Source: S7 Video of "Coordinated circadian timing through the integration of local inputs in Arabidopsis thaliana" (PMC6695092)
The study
The authors image a luciferase reporter of the core clock gene GIGANTEA (GI::LUC) across Arabidopsis thaliana seedlings for several days, under different light conditions, after cuts and with altered metabolic inputs, to study how clock timing is organised across the plant.

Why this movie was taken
It tests the effect of giving sugar to only one part of a root. A wild-type (Col-0) GI::LUC seedling, grown for 4 days in 12 h light/12 h dark cycles, was cut at the hypocotyl junction. The excised root was laid across two adjacent agar pads: about the top 1 mm rests on medium with 90 mM (3%) sucrose, the rest on medium without sugar. It was then filmed in constant darkness, on a vertical plate. Single panel; colour shows luminescence (GI promoter activity), from dark (400) to yellow (800) on the colour bar. One frame every 90 min, from 24 to 144 h after transfer to darkness; no printed clock. Scale bar 0.5 mm.

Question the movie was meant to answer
How does GI::LUC luminescence change over time along the root, and does it differ between the part on sucrose and the rest?

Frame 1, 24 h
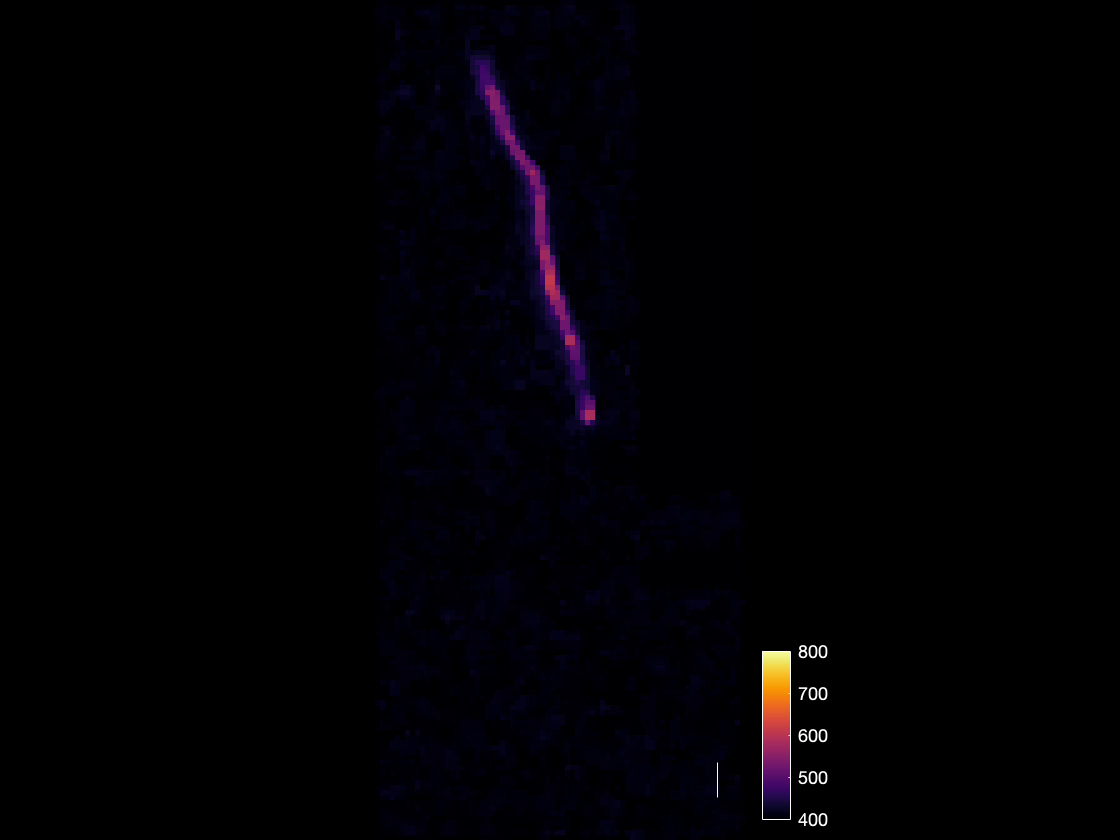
This is an excised Arabidopsis root, roughly 5 mm long, cut off from the shoot that normally supplies its sugar and long-distance timing cues. Each root cell carries its own clock, a transcriptional feedback loop. From other work, CCA1 and LHY repress *GI* around dawn, expression rises towards dusk, and the evening complex helps shut it down at night. GI::LUC reports that promoter rhythm, although light output also depends on luciferin, oxygen, ATP and the amount of living tissue. With no light to reset them, these cells must keep time on their own and through signals from neighbours. Sucrose under only the top millimetre or so, next to the cut, asks whether local sugar alters local rhythms and whether any effect spreads rootward.

After a day in darkness, the root is still metabolically active and expressing GI along its length, at moderate, patchy levels. The mid-root and the extreme tip are somewhat brighter, with a dimmer stretch just behind the tip. The tip signal probably comes from the densely packed meristem, though an earlier clock phase there could also contribute. The sucrose-fed end shows no advantage yet and is faint at the cut itself. One time point cannot separate phase from expression level.

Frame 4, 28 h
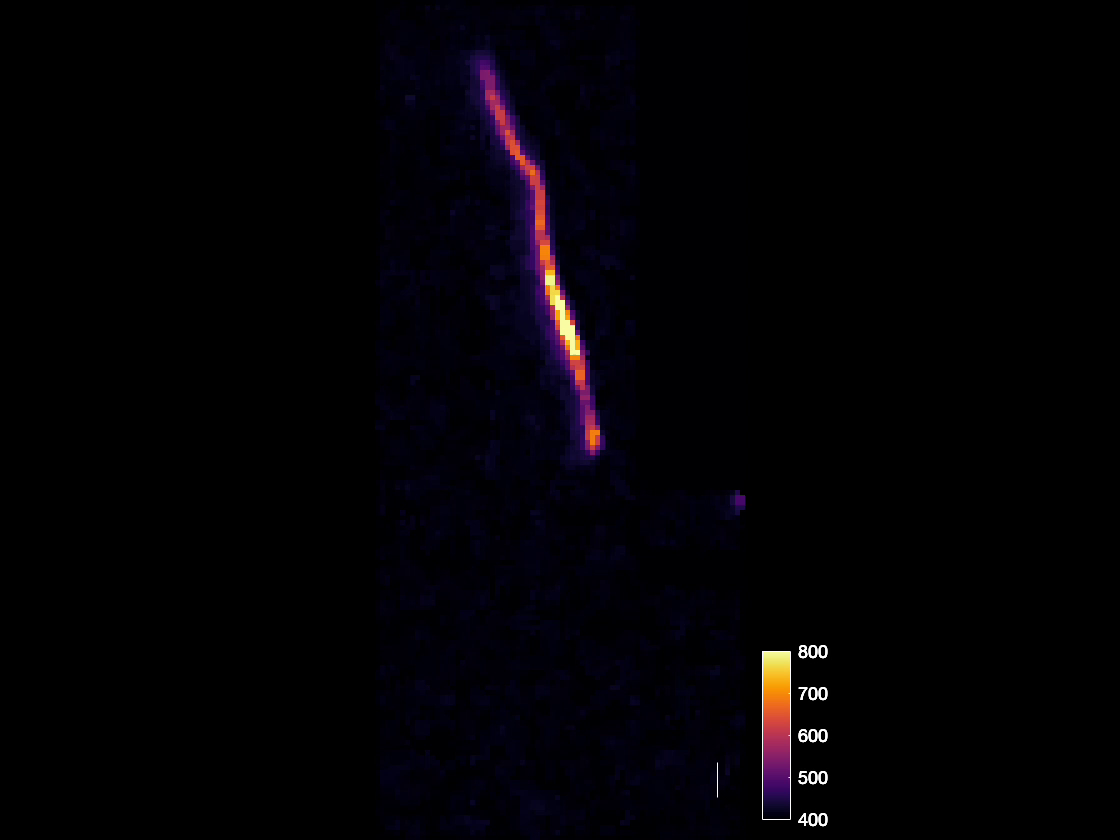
The root's cells are moving together into the rising phase of their GI rhythm with no light to cue them, as expected of a self-sustained clock in its subjective day, when morning repression by CCA1/LHY lifts. The rise is uneven. GI::LUC climbs fastest in mature tissue in the lower half, well outside the sucrose zone, reaching the top of the scale by 27 h and then spreading mainly shootward. The sugar-fed end brightens only modestly. Cells in the lower root may be earlier in phase or express more reporter; peak times will decide. Sucrose has given no visible advantage in timing so far.

The tip has advanced roughly 0.4 to 0.5 mm, so the root can still fund growth without its shoot. Reserves could contribute, but a companion root given mannitol instead of sucrose hardly lengthens, so sugar taken up at the fed end and carried to the tip is probably important; in other dark-grown seedlings, carbohydrate starvation halts the root meristem's cell cycle (PMC10480265). The dimmer stretch travels with the tip, suggesting an elongation zone where expanding, vacuolated cells dilute the reporter, rather than a fixed group of weakly expressing cells.

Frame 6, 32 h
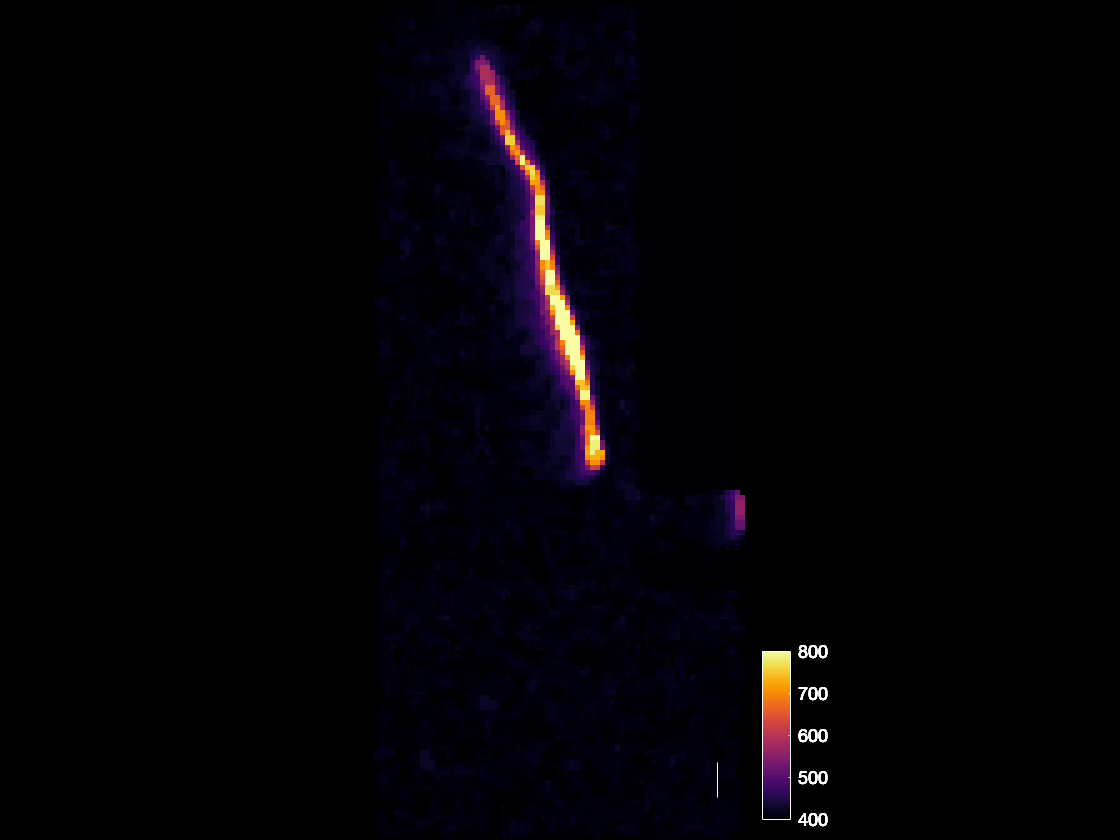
The root's cells are still climbing towards their GI peak together, as expected in the later subjective day, when repression by CCA1/LHY is low and the evening complex has probably not yet taken hold. GI::LUC is now high along most of the root. The strongest region, in the lower half, spreads both shootward and towards the tip. Because it exceeds the top of the scale, its true maximum, and whether it has already passed, cannot be read.

The tip cells rise sharply, and the dim stretch behind them climbs with them, from about 550 to over 700. Those cells are therefore in the same rising phase as the tip, and dilution by expansion can lower their signal without delaying their clocks. The tip advances about 0.3 mm, showing that growth continues.

The sugar-fed end rises too, but remains the weakest mature tissue, especially at the cut. Local sucrose has not made it lead; wounding, lower expression or a later phase could each hold it back.

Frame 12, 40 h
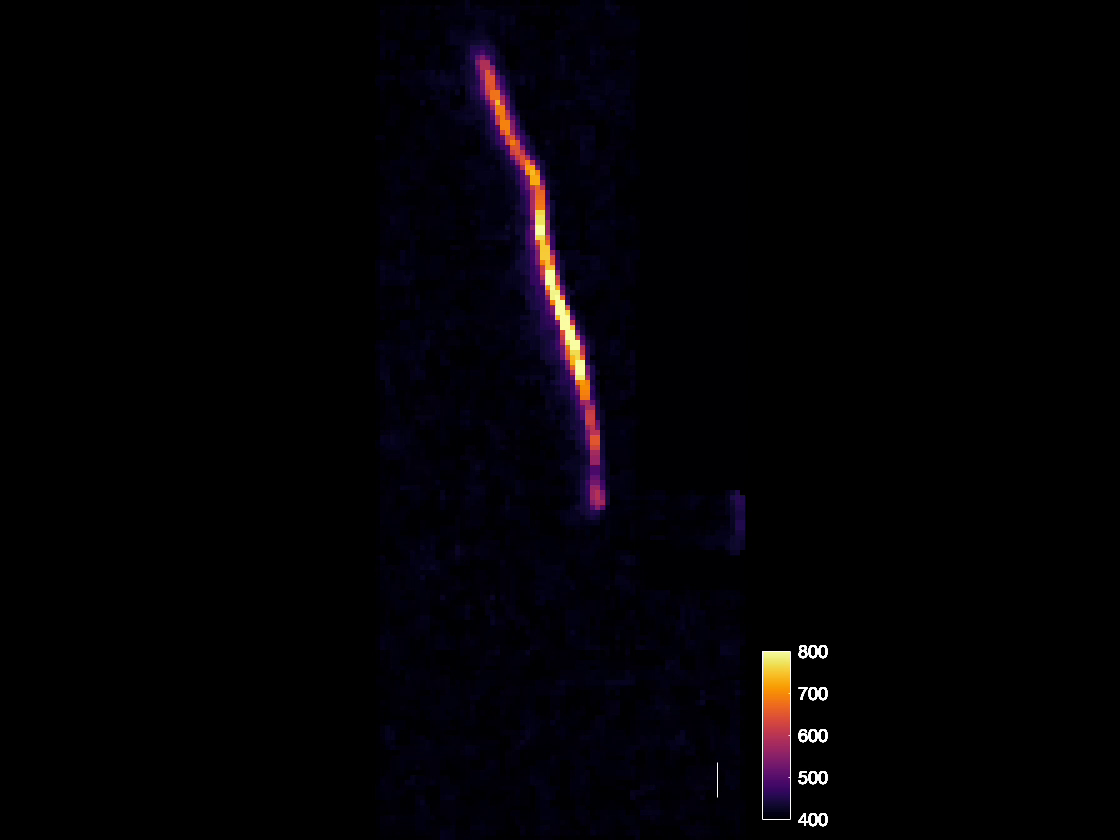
The clocks at the root tip have passed their GI peak and are switching the promoter off, while mature cells lag behind. The tip peaks around 33–34 h, then falls to roughly 550–600 by 40 h. This decline spreads shootward through the young root, whereas the middle is still above the scale at 40 h, over a stretch that is only beginning to shrink. In early subjective night, rising TOC1 and evening complex activity probably repress *GI*. The gradient suggests an earlier phase at the tip, since a general loss of luciferin or ATP would not readily give this order.

The tip advances about another 0.6 mm, so dilution by expanding cells may deepen the decline.

The sugar-fed end rises slowly to a modest maximum near 38–39 h, then eases. The delay is confined to about the first half millimetre; the rest of the fed tissue and the unfed cells beyond it crest by 34–37 h. Sucrose has therefore not made the fed end lead in this first cycle; later cycles will test its period.

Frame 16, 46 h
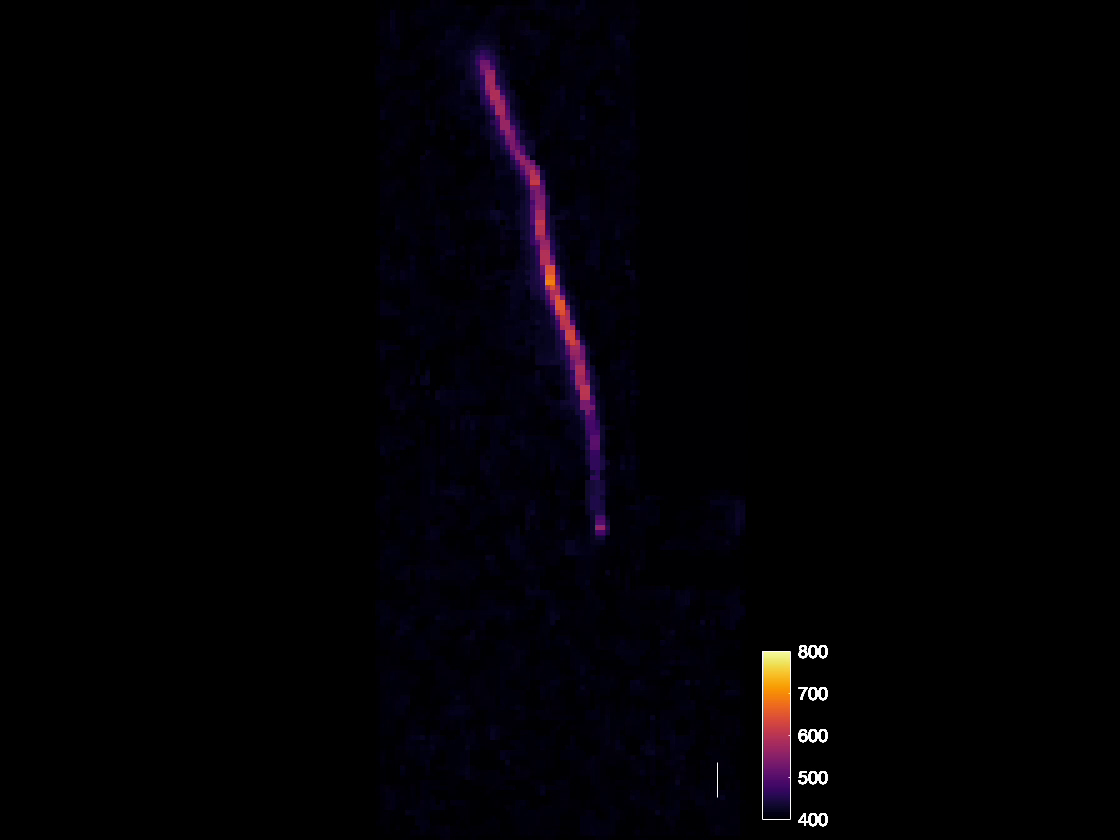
GI expression is now being shut down along the whole root, as expected in subjective night, when the evening complex probably holds *GI* repressed. The mature middle, last above 800, drops to roughly 600–700 by 46 h, fading from both sides so that its centre stays brightest longest. Because luciferase activity is short-lived once luciferin is present (known from other work), such a fall can follow reduced promoter activity closely. Ageing or falling ATP could contribute; recovery next cycle would argue against them.

The young tissue behind the tip is furthest into its trough, near 450, supporting an earlier phase there. The extreme tip departs from the steady decline described at 40 h: it holds around 600, perhaps rising slightly at 42 h, then eases. Dense meristem may keep it visible, or its clock may be nearing its next rise.

The tip advances another 0.4 mm or so. The sugar-fed end fades alongside mature tissue, to about 550–600, with no clear separation in timing.

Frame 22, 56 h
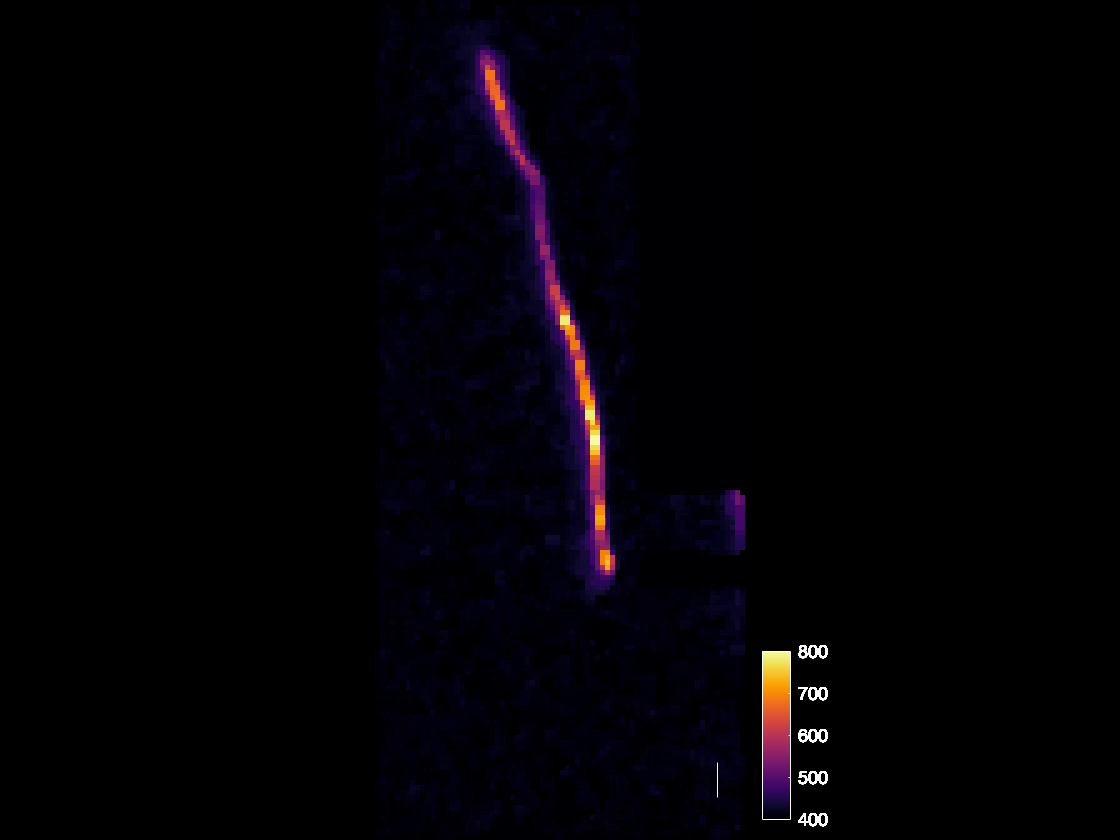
The root's clocks have passed their GI trough around subjective dawn and are starting a second cycle, with a timing difference now visible at the sugar boundary. The sugar-fed end falls to about 550 near 48–50 h, starts recovering by 51–52 h and reaches nearly 700 by 56 h. Farther rootward, unfed mature cells turn upward only near 52 h and are still near 500–550. This contrast revises the 46 h view of no clear separation in timing. Sucrose may be advancing the local clock; in other work, low sugar raises *PRR7* through bZIP63, and sugar relieves this (PMC6108399). However, the end of a companion root given mannitol turns upward just as early, with no such contrast behind it, so slow or weak unfed neighbours, or an effect of the cut, remain alternatives.

The lower root also rises from about 52 h, exceeding 800 in places, so direct contact with sugar isn't required for early recovery. The late zone thus lies between two earlier ends. This rebound argues against ageing or ATP loss as the main cause of the earlier fall. The tip brightens overall and advances another 0.6 mm, so growth continues.

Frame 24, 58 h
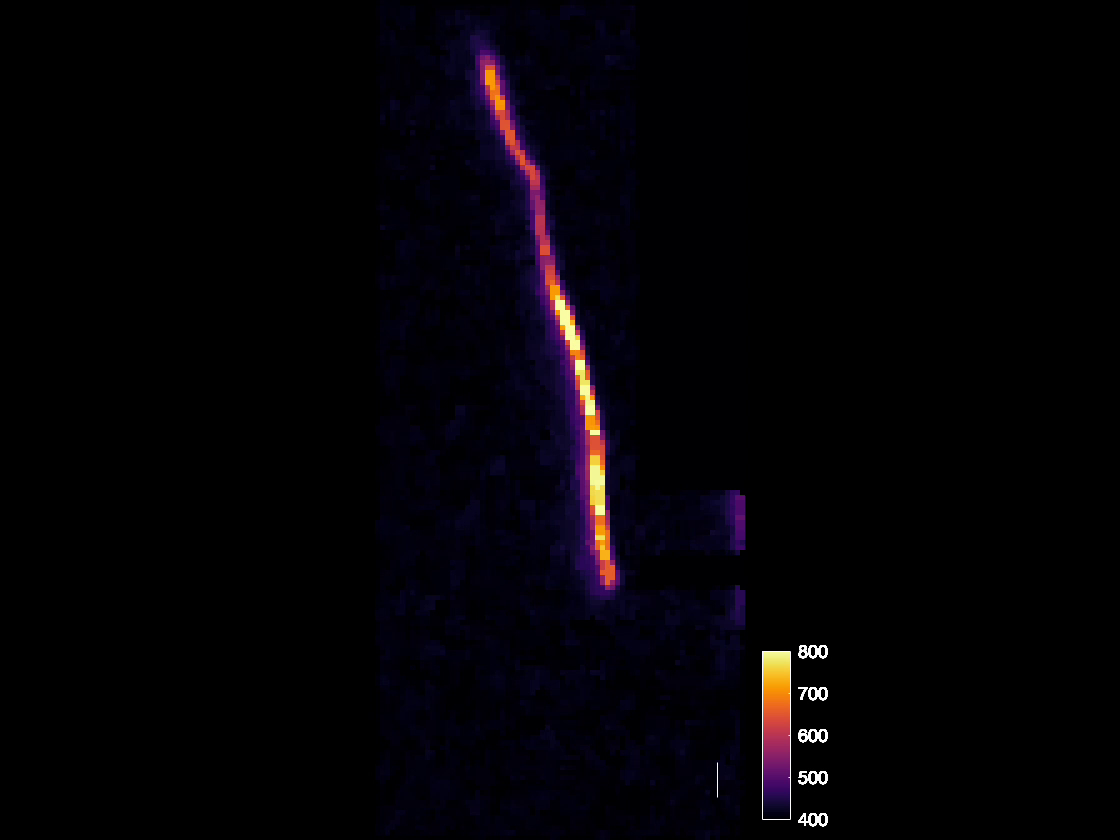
The second GI rise is now closing in on the late zone from both sides. The lower root climbs fastest: most of it passes 800, and the front of strong expression moves shootward by about 0.3 to 0.4 mm. From the sugar-fed end, expression grades down rootward, and cells just beyond the fed zone rise from about 550 to 600–650. Cells between the two fronts, still lowest, reach only about 550–600. Such converging fronts could come from neighbouring clocks coupling, from sugar moving along the root, or simply from a fixed order of phases, with each region rising on its own schedule; these frames cannot separate them.

The fed end itself gains little, to just over 700, so sucrose is associated with earlier timing here rather than the highest output.

The tip advances about 0.2 mm. Young tissue behind it fills in strongly, while the extreme tip brightens at 57 h and then eases to about 650, too brief a dip to call a peak.

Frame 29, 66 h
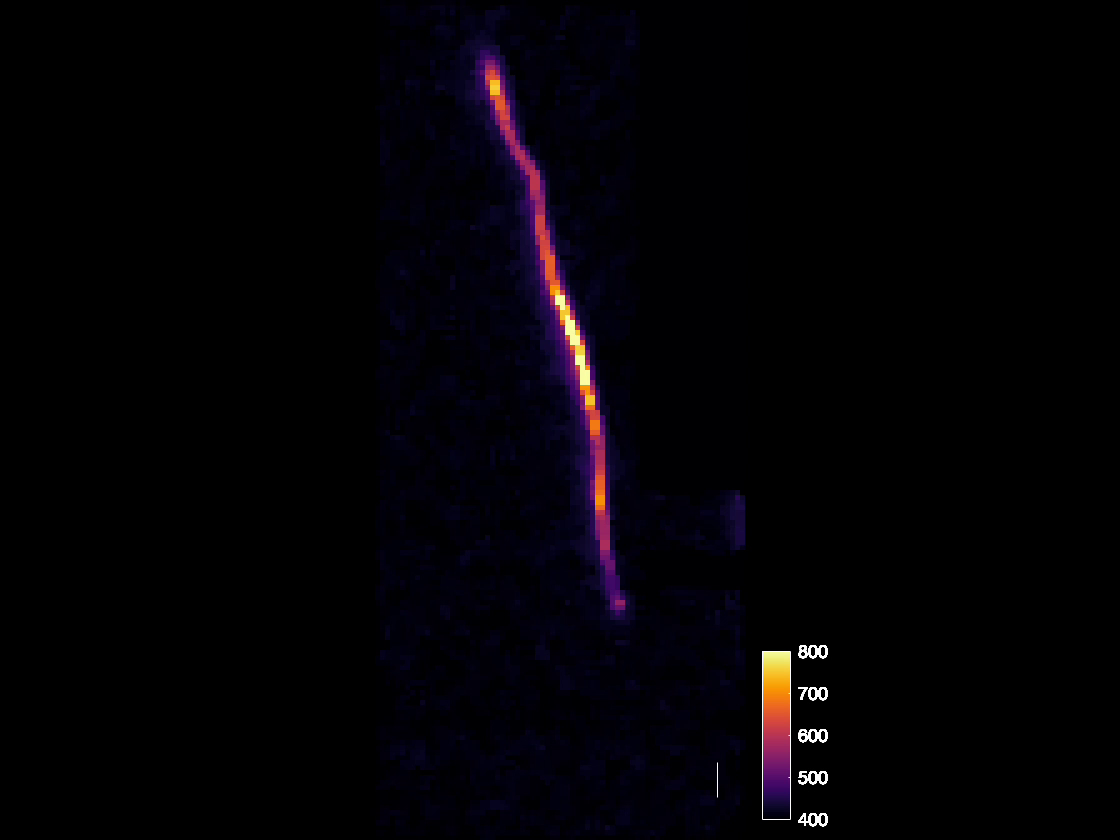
The root's clocks are passing their second GI peak and returning to repression, again in sequence. The tip region crests near 58 h and then falls, with young tissue behind it reaching about 470–490 by 66 h. The decline moves shootward, while the mid-root still exceeds 800, so its peak time stays hidden. Evening complex repression is probably being renewed locally, with each region keeping the same broad order as in cycle one.

The sugar-fed end reaches a modest crest around 60–61 h, then mostly eases to 600–650, apart from one bright spot. Unfed cells just rootward crest at 60–62 h, at only about 650, so the fed end's earlier start hardly carries through to the crest. In the first cycle the fed end trailed the tip by about five hours; now it trails by about two. A sucrose-linked advance could do this, but the end of a companion root given mannitol also crests near 60 h, so sugar is not needed to explain a crest at this hour. Wounding remains an alternative.

The tip grows another 0.4 mm or so. Its extreme end again outlasts the tissue behind, consistent with a dense meristem ahead of expanding, reporter-diluting cells.

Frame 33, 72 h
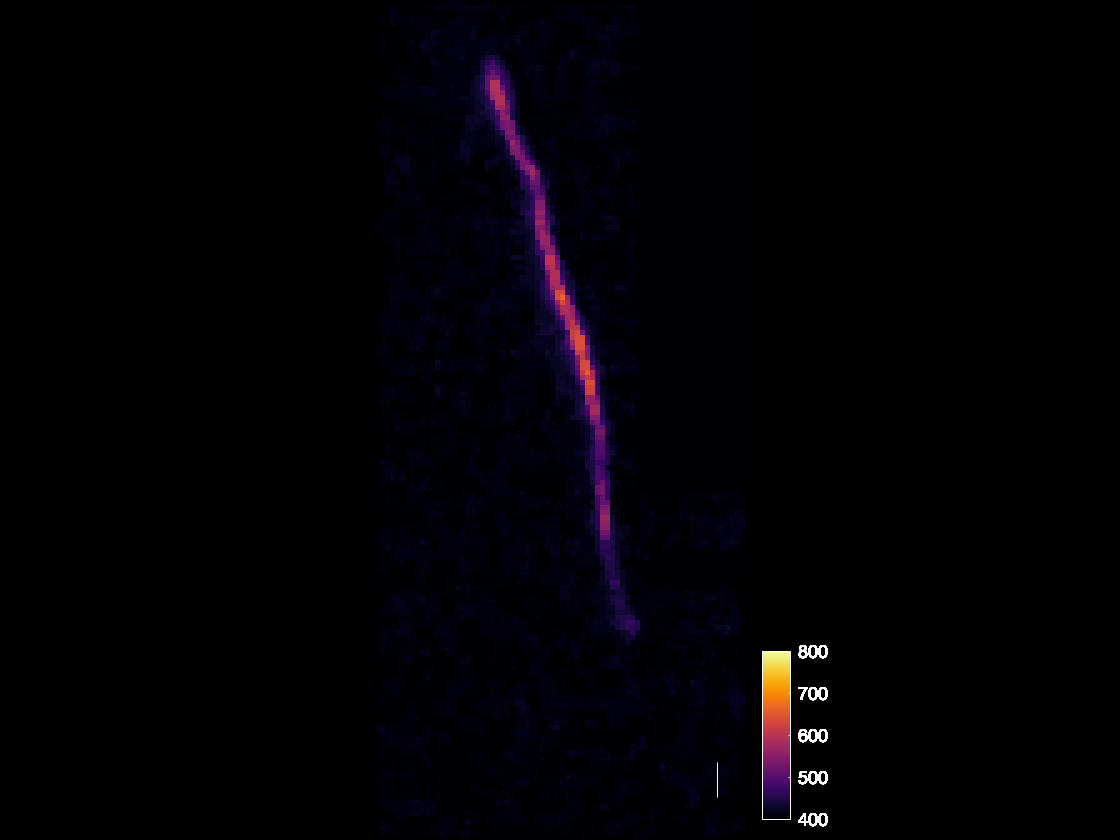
Repression of *GI* is deepening along the whole root as its clocks run down into a second subjective night. The mid-root, last to respond, drops out of the saturated range only around 69–70 h and falls to about 600–650 by 72 h. Young tissue below it is already near 450–500, so the tip-to-middle order holds. The mid-root left saturation near 44 h in cycle one, suggesting a cycle of about 26 h there, although changing amplitude makes that threshold a rough guide. Slow cycling would not be unusual: in other work, *GI::LUC* slows without sucrose under constant red or blue light (PMC6563356), and it cycles at about 28 h in roots under constant light (PMC8559795).

The sugar-fed end declines more gently, its bright spot fading from about 750 to 600, and unfed cells just rootward settle near 530–550. Neither has turned upward, so the next trough will test whether sucrose shortens the local cycle.

The extreme tip, which outlasted its neighbours at 66 h, now fades almost to their level while advancing nearly 0.4 mm. Continued growth makes dying tissue an unlikely cause there; a falling clock phase fits better.

